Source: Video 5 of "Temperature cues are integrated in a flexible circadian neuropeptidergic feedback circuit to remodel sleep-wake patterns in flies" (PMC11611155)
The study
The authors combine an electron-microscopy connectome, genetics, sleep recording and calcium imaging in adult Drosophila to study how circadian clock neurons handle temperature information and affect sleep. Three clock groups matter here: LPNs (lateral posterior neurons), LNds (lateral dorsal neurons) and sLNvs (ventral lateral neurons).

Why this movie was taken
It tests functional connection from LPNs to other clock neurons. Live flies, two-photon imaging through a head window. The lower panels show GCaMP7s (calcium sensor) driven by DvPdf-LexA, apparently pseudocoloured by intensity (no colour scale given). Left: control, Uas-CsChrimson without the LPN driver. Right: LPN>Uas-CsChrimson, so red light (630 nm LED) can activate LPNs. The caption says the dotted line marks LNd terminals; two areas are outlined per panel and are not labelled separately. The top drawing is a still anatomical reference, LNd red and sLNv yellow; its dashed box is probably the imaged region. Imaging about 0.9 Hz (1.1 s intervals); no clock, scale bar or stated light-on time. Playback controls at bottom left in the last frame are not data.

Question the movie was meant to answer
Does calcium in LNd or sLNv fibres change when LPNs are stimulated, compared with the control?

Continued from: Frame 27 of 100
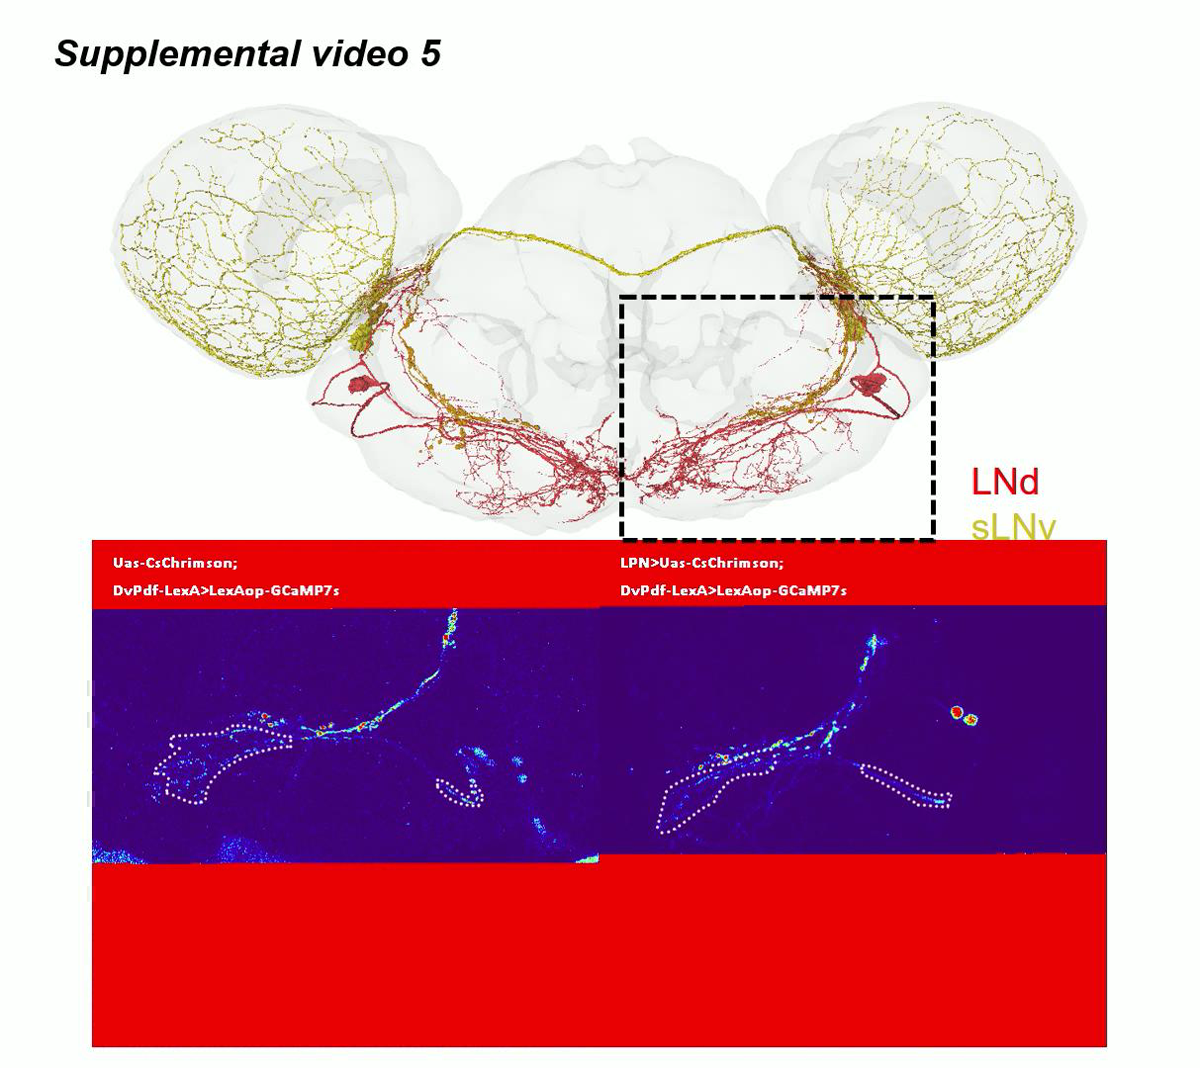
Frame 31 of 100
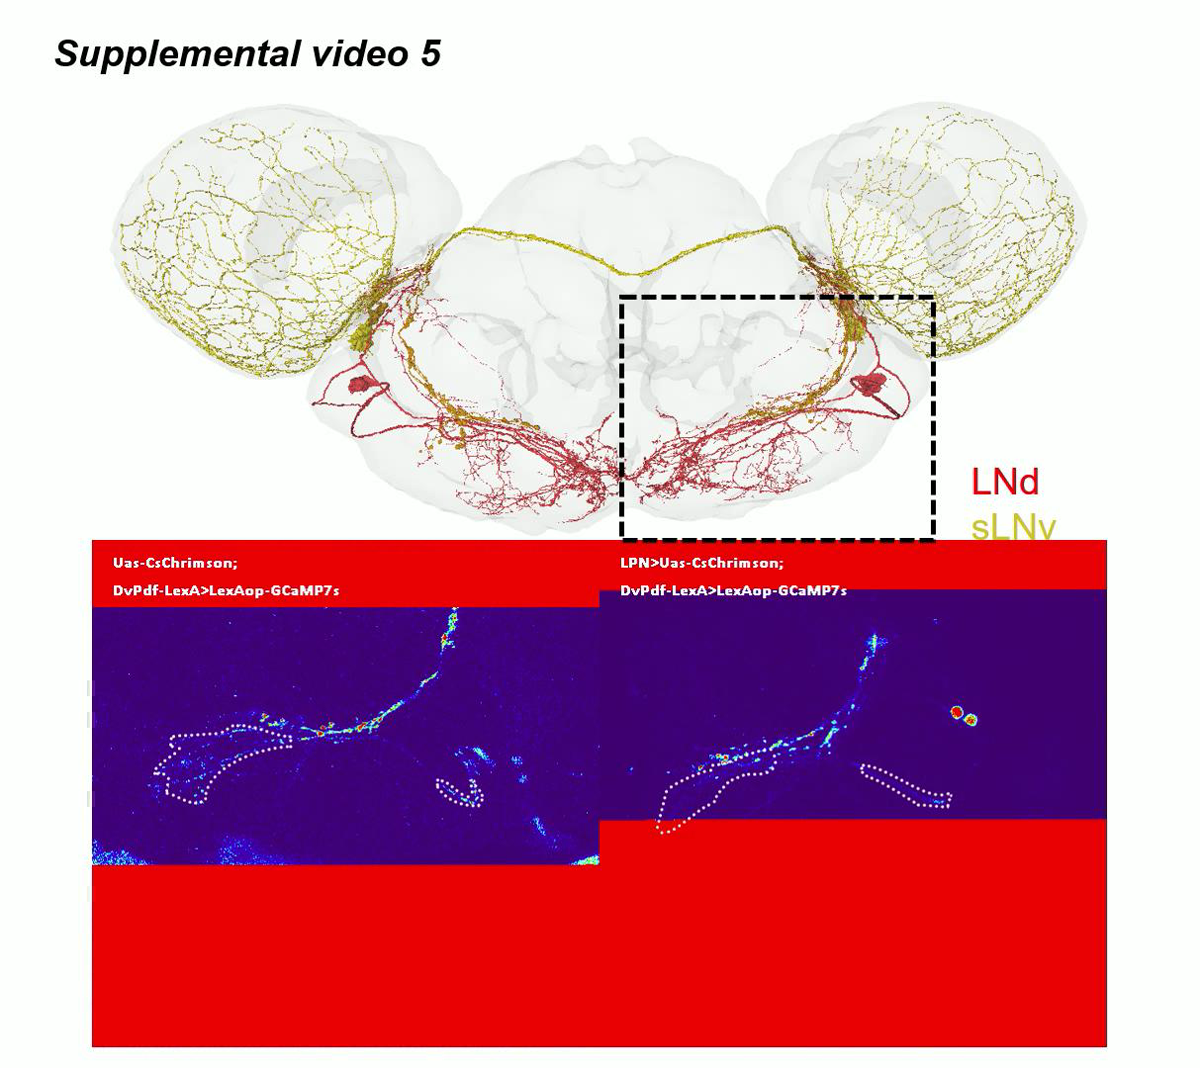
The LNd terminals in the LPN>CsChrimson fly lose calcium by the second scan of light, probably only 1 to 2 seconds after it came on, the first change that fits an LPN effect. GCaMP7s falls to about half its pre-light level in the medial outlined arbor and to about 40% in the lateral outlined neurite, leaving only a weaker spot at its far end. Fine strands along and below the bundle's lower edge fall to about half as well, and they are probably LNd branches too. The main bundle, probably including sLNv varicosities, stays within a few percent of its earlier level.

The selective fall suggests that LPNs inhibit LNds, reducing their firing and calcium entry. Glutamate-gated chloride channels or a peptide receptor could do this, but the movie cannot separate them or show a direct synapse. Because GCaMP7s itself needs time to dim, the inhibition may begin sooner than it appears.

The control's medial LNd arbor keeps its signal under the same light. A small depth shift remains possible, although the fibres have not moved sideways, so the fall must persist. The light band hides only the medial outline's lowest tip.

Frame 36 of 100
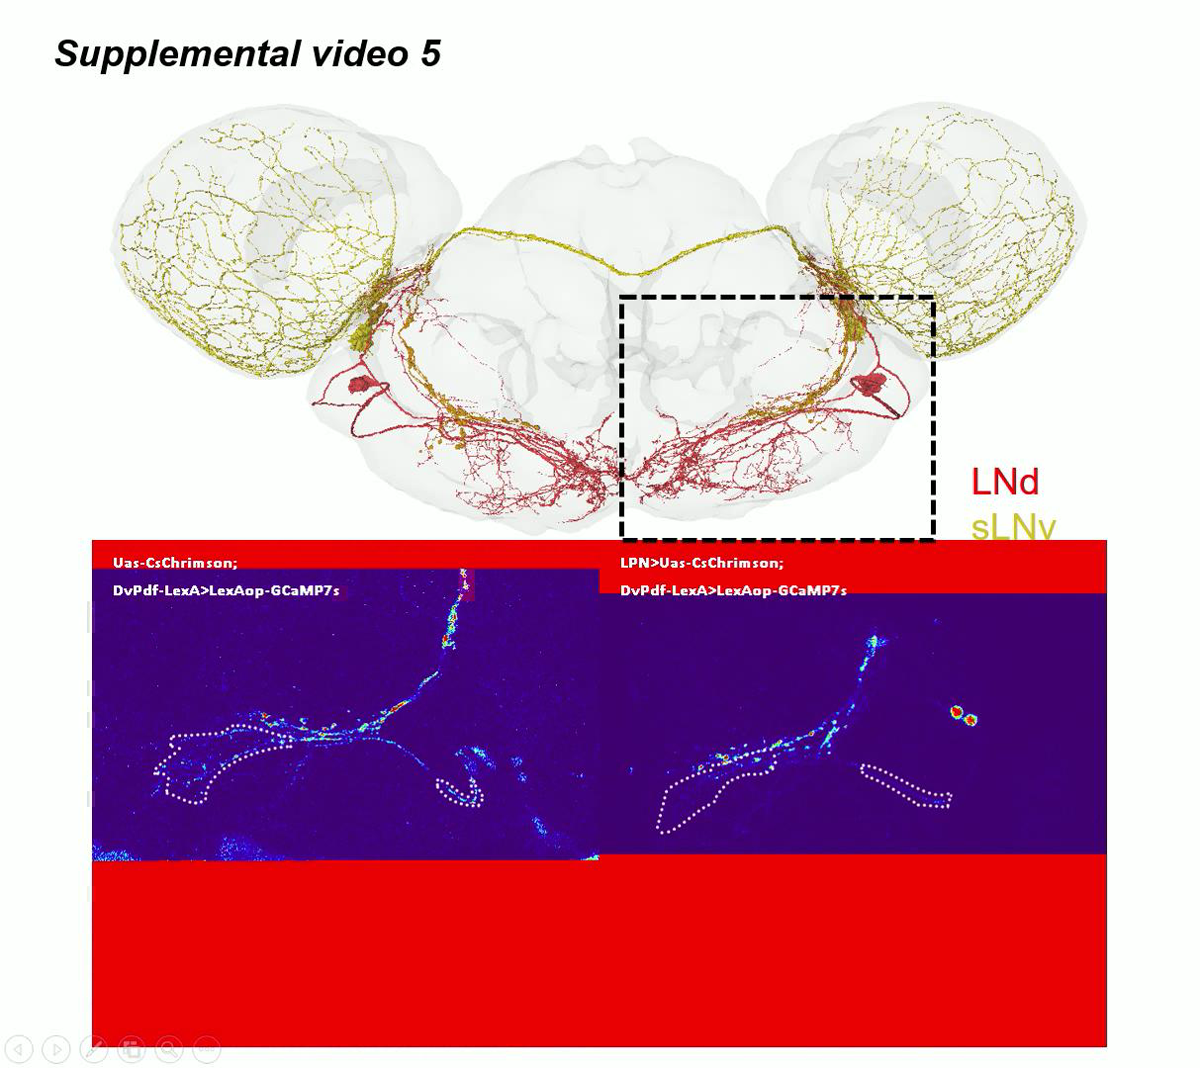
The LNd terminals in the LPN>CsChrimson fly stay low in calcium in the third scan of light, probably 2 to 3 seconds after it came on, so the fall has passed its first test of persistence. GCaMP7s remains at about half its pre-light level in the medial outlined arbor, whose lowest tip is now free of the light band and also dark. The lateral outlined neurite is fainter still, near a quarter of its pre-light level. The main bundle, probably including sLNv varicosities, keeps its full signal, which argues against a large focus shift or general bleaching.

The control's LNd terminals are not silenced by the same light. Its medial arbor stays faintly visible, and the thin neurite is bright again, as in the earlier movement swings.

Sustained LPN inhibition of LNds is therefore the better reading, probably through continued transmitter or peptide release holding their firing down. Recovery after the light would strengthen it. The sLNv fibres show no clear response.

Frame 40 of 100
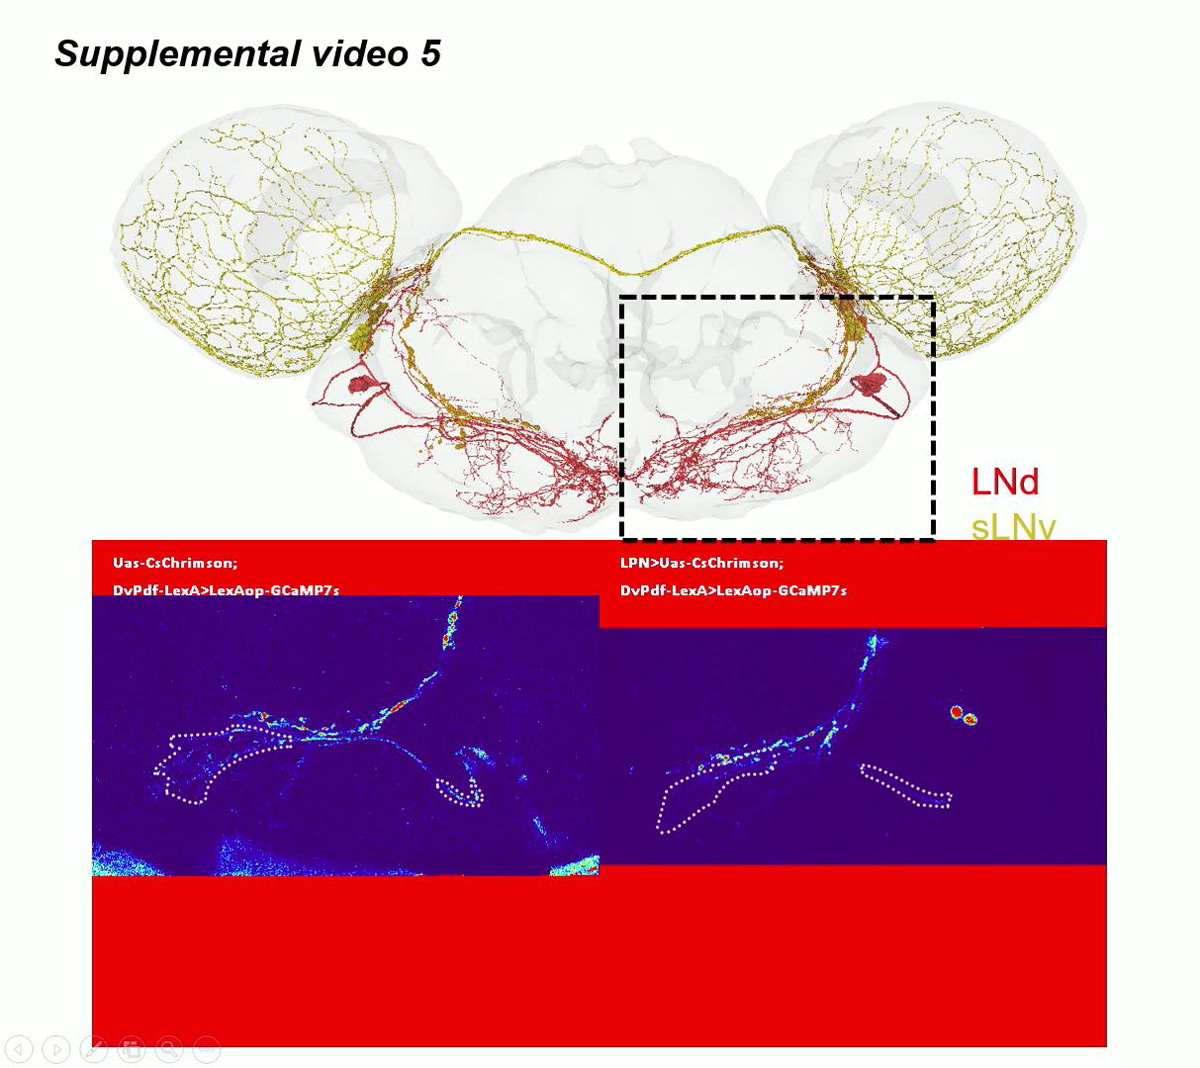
The LNd terminals in the LPN>CsChrimson fly remain low in calcium in the fourth scan of light, probably 3 to 4 seconds after it came on, with no sign of escape. GCaMP7s stays at about half its pre-light level through the medial outlined arbor and near a quarter in the lateral neurite, where only a trace remains at the far end. The fall has therefore levelled off after its early drop, as expected if LPNs keep releasing an inhibitory signal without strong adaptation. The true depth of inhibition is uncertain, because a signal this close to the display floor cannot show a further decrease.

Bundle beads in the same fly, probably including sLNv varicosities, barely change, so the sLNv fibres still show no clear response. The control's thin neurite stays visible under the same light, and its medial LNd arbor dims by only about a fifth, within what this fly shows without light. Some of its lateral patches dim, but they have varied this way before, so this probably reflects movement.

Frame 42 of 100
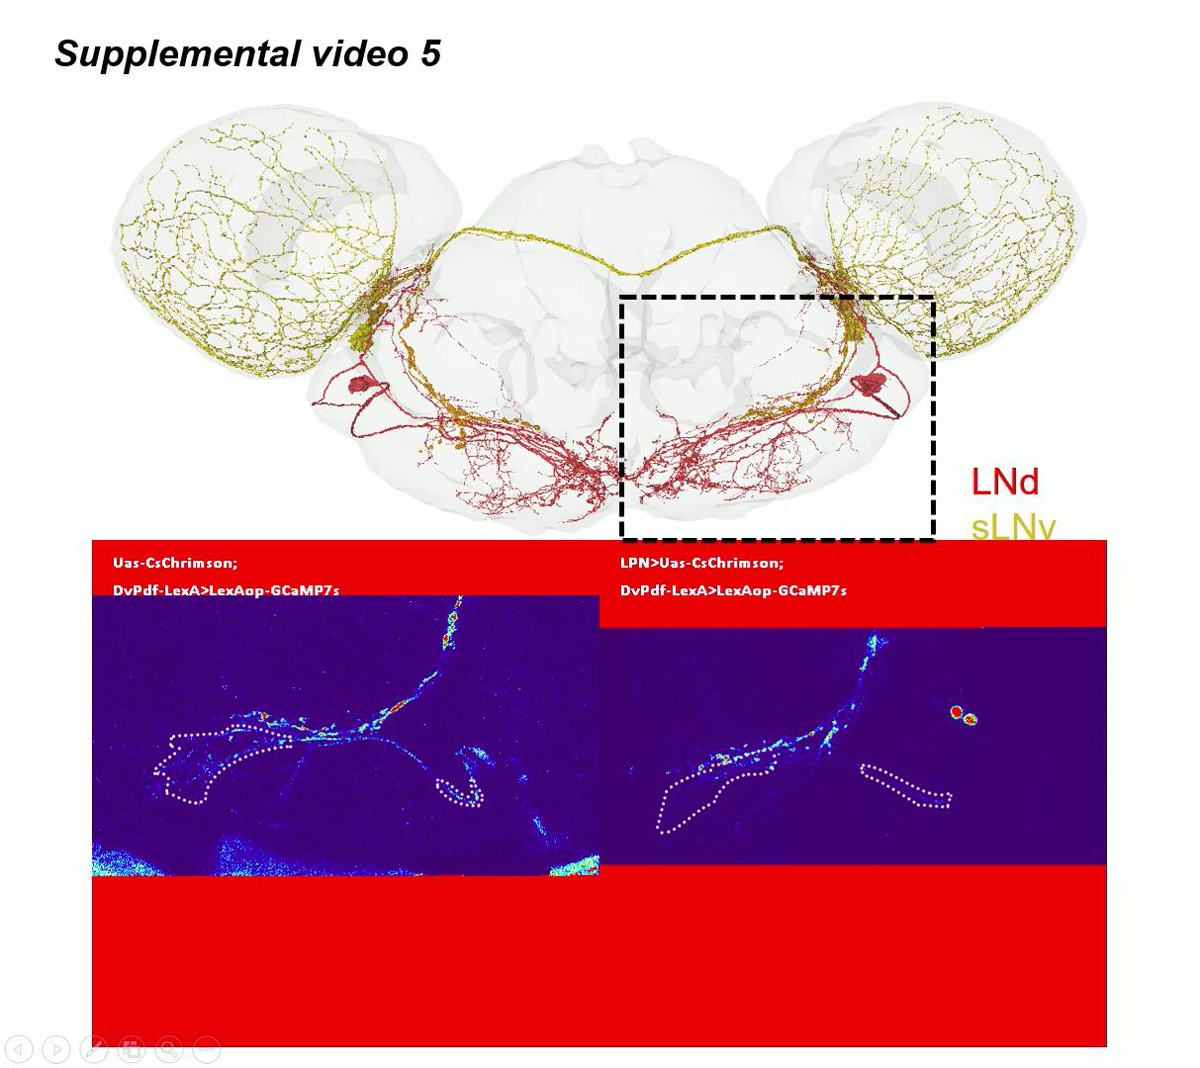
The LNd terminals in the LPN>CsChrimson fly are not measured anew here, because the movie is still holding the fourth scan of the light period. GCaMP7s is the same low signal in the medial outlined arbor and lateral neurite, beside the same bundle beads, and the control is equally unchanged. This neither strengthens nor weakens the case that LPNs hold LNd calcium down.

The useful test is still to come: if LPN release is what keeps the LNds quiet, their calcium should climb once the light ends, perhaps slowly if a peptide is involved.

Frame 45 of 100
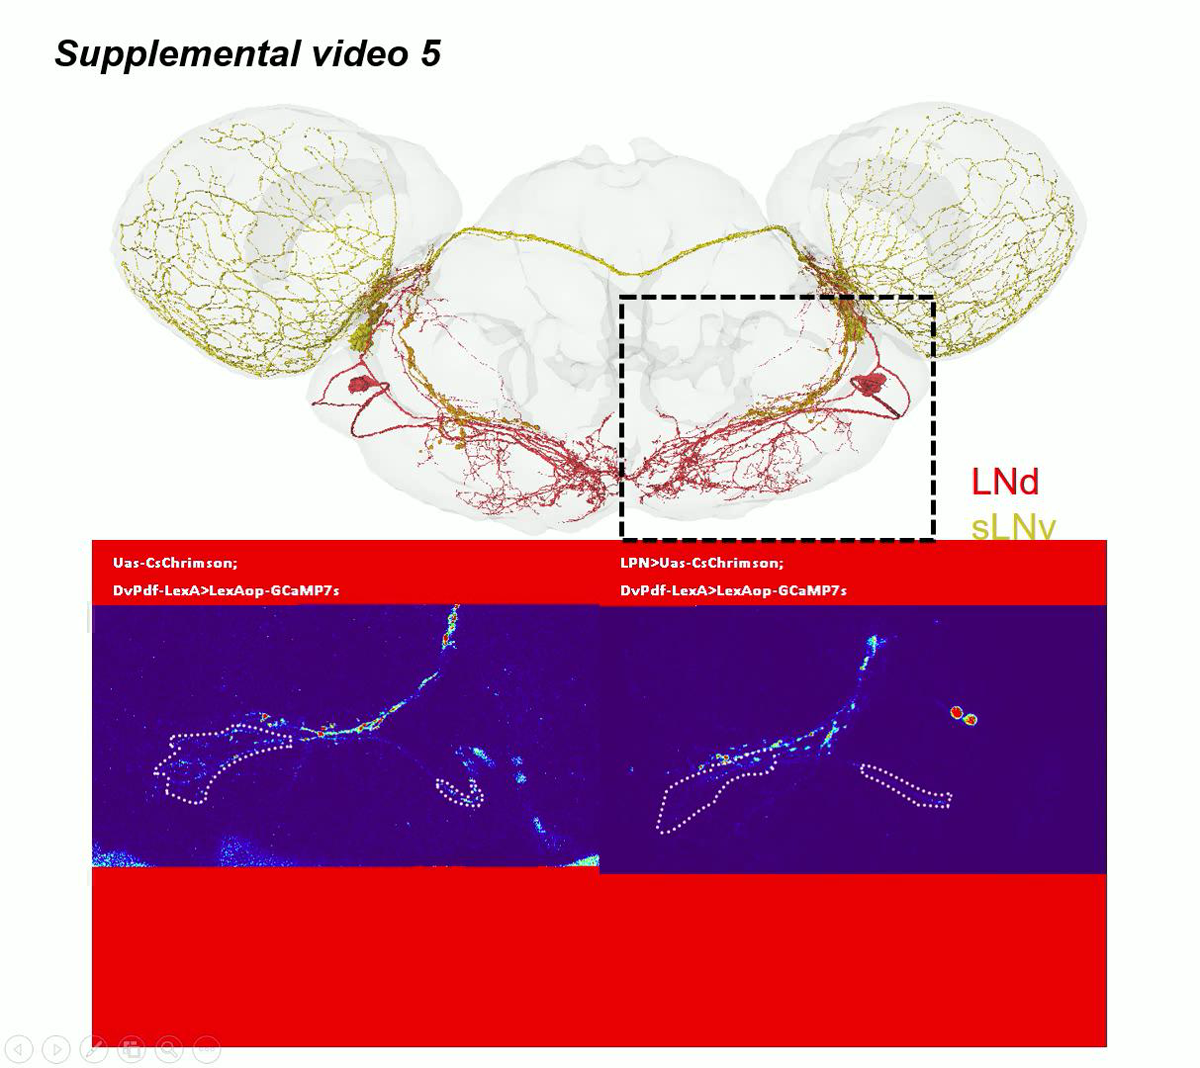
The LNd terminals in the LPN>CsChrimson fly stay low in calcium in the fifth scan of light, probably 4 to 5 seconds after it came on. This is a new measurement. GCaMP7s is still at about half its pre-light level across the medial outlined arbor and about a quarter in the lateral neurite, where only the far end shows. The bundle beads, probably including sLNv varicosities, keep their pattern and level. LPN drive therefore still appears to hold the LNds down, with no sign of the inhibition wearing off and no clear sLNv response.

The control swings again: its thin neurite fades almost to background, its lower-arch beads brighten slightly as the upper arch dims, and a lateral patch appears. The same happened before the light, so this is probably brain movement. It also shows that movement alone can dim a fine neurite, so the case for inhibition rests on the LNd fall lasting beside a stable bundle, where the control's neurite flips back and forth, and on recovery after the light.

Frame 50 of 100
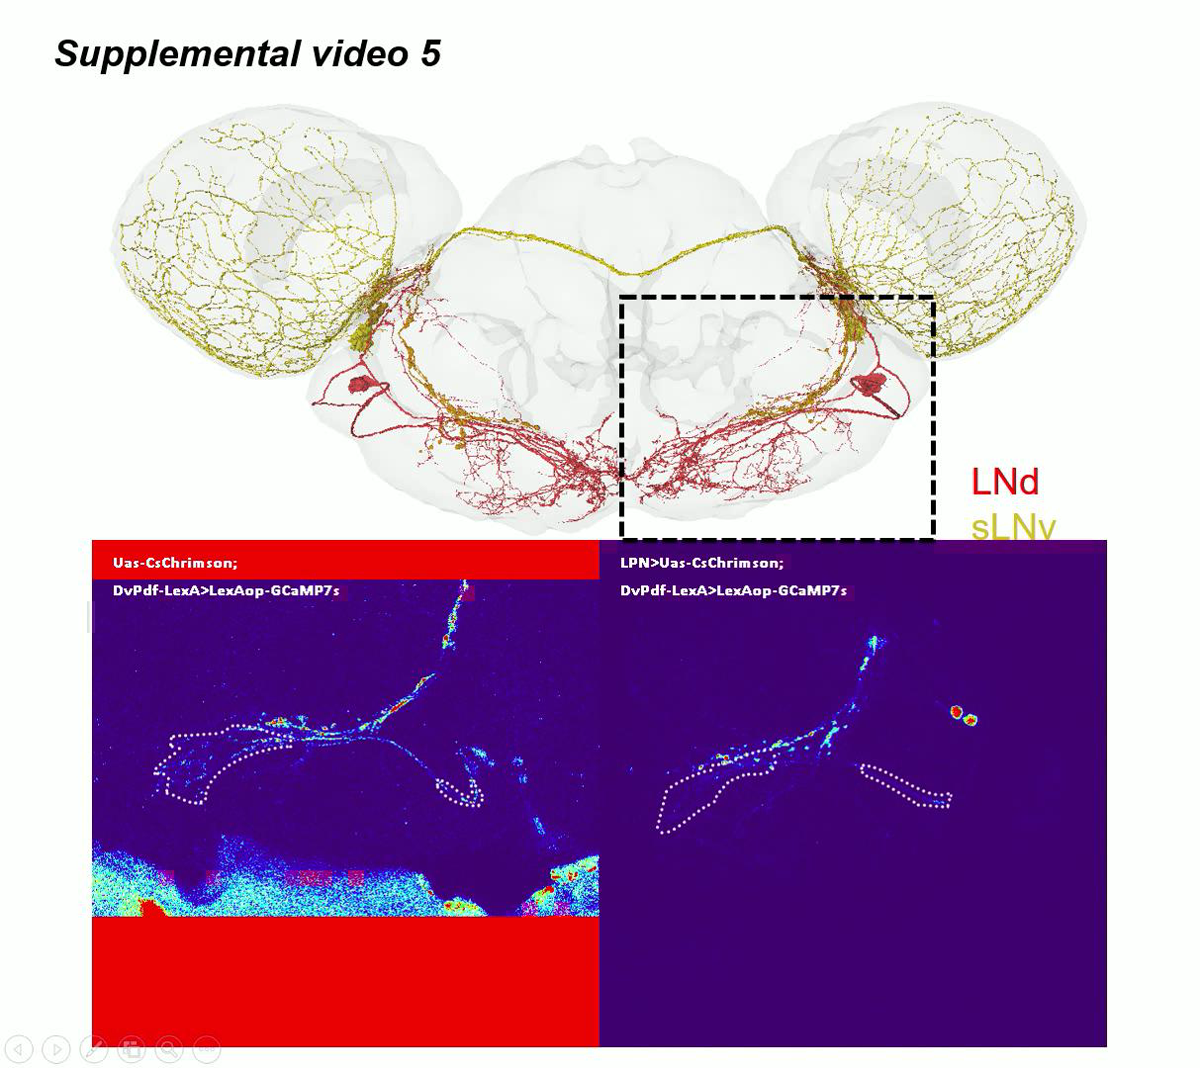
The LPNs in the LPN>CsChrimson fly have probably just lost their light drive, since the LED bands are absent from this fly's new scan after five scans of light. They remain in the control, so the two recordings seem not to be exactly aligned. CsChrimson should close quickly in the dark, so LPN firing ought to fall soon.

The LNd terminals have not clearly recovered. GCaMP7s stays at about half its pre-light level in the medial outlined arbor and under a third in the lateral neurite. The fine branches below the bundle and the strand joining the lateral neurite to it are slightly brighter than during the light, which may be the start of recovery. Bundle beads, probably including sLNv varicosities, are about 10% dimmer, within their flicker. The delay, about one scan, is too short to count against inhibition: released peptide or second-messenger signalling could outlast LPN firing.

In the control, the thin neurite and the upper arch brighten again, the familiar swing that probably reflects brain movement.

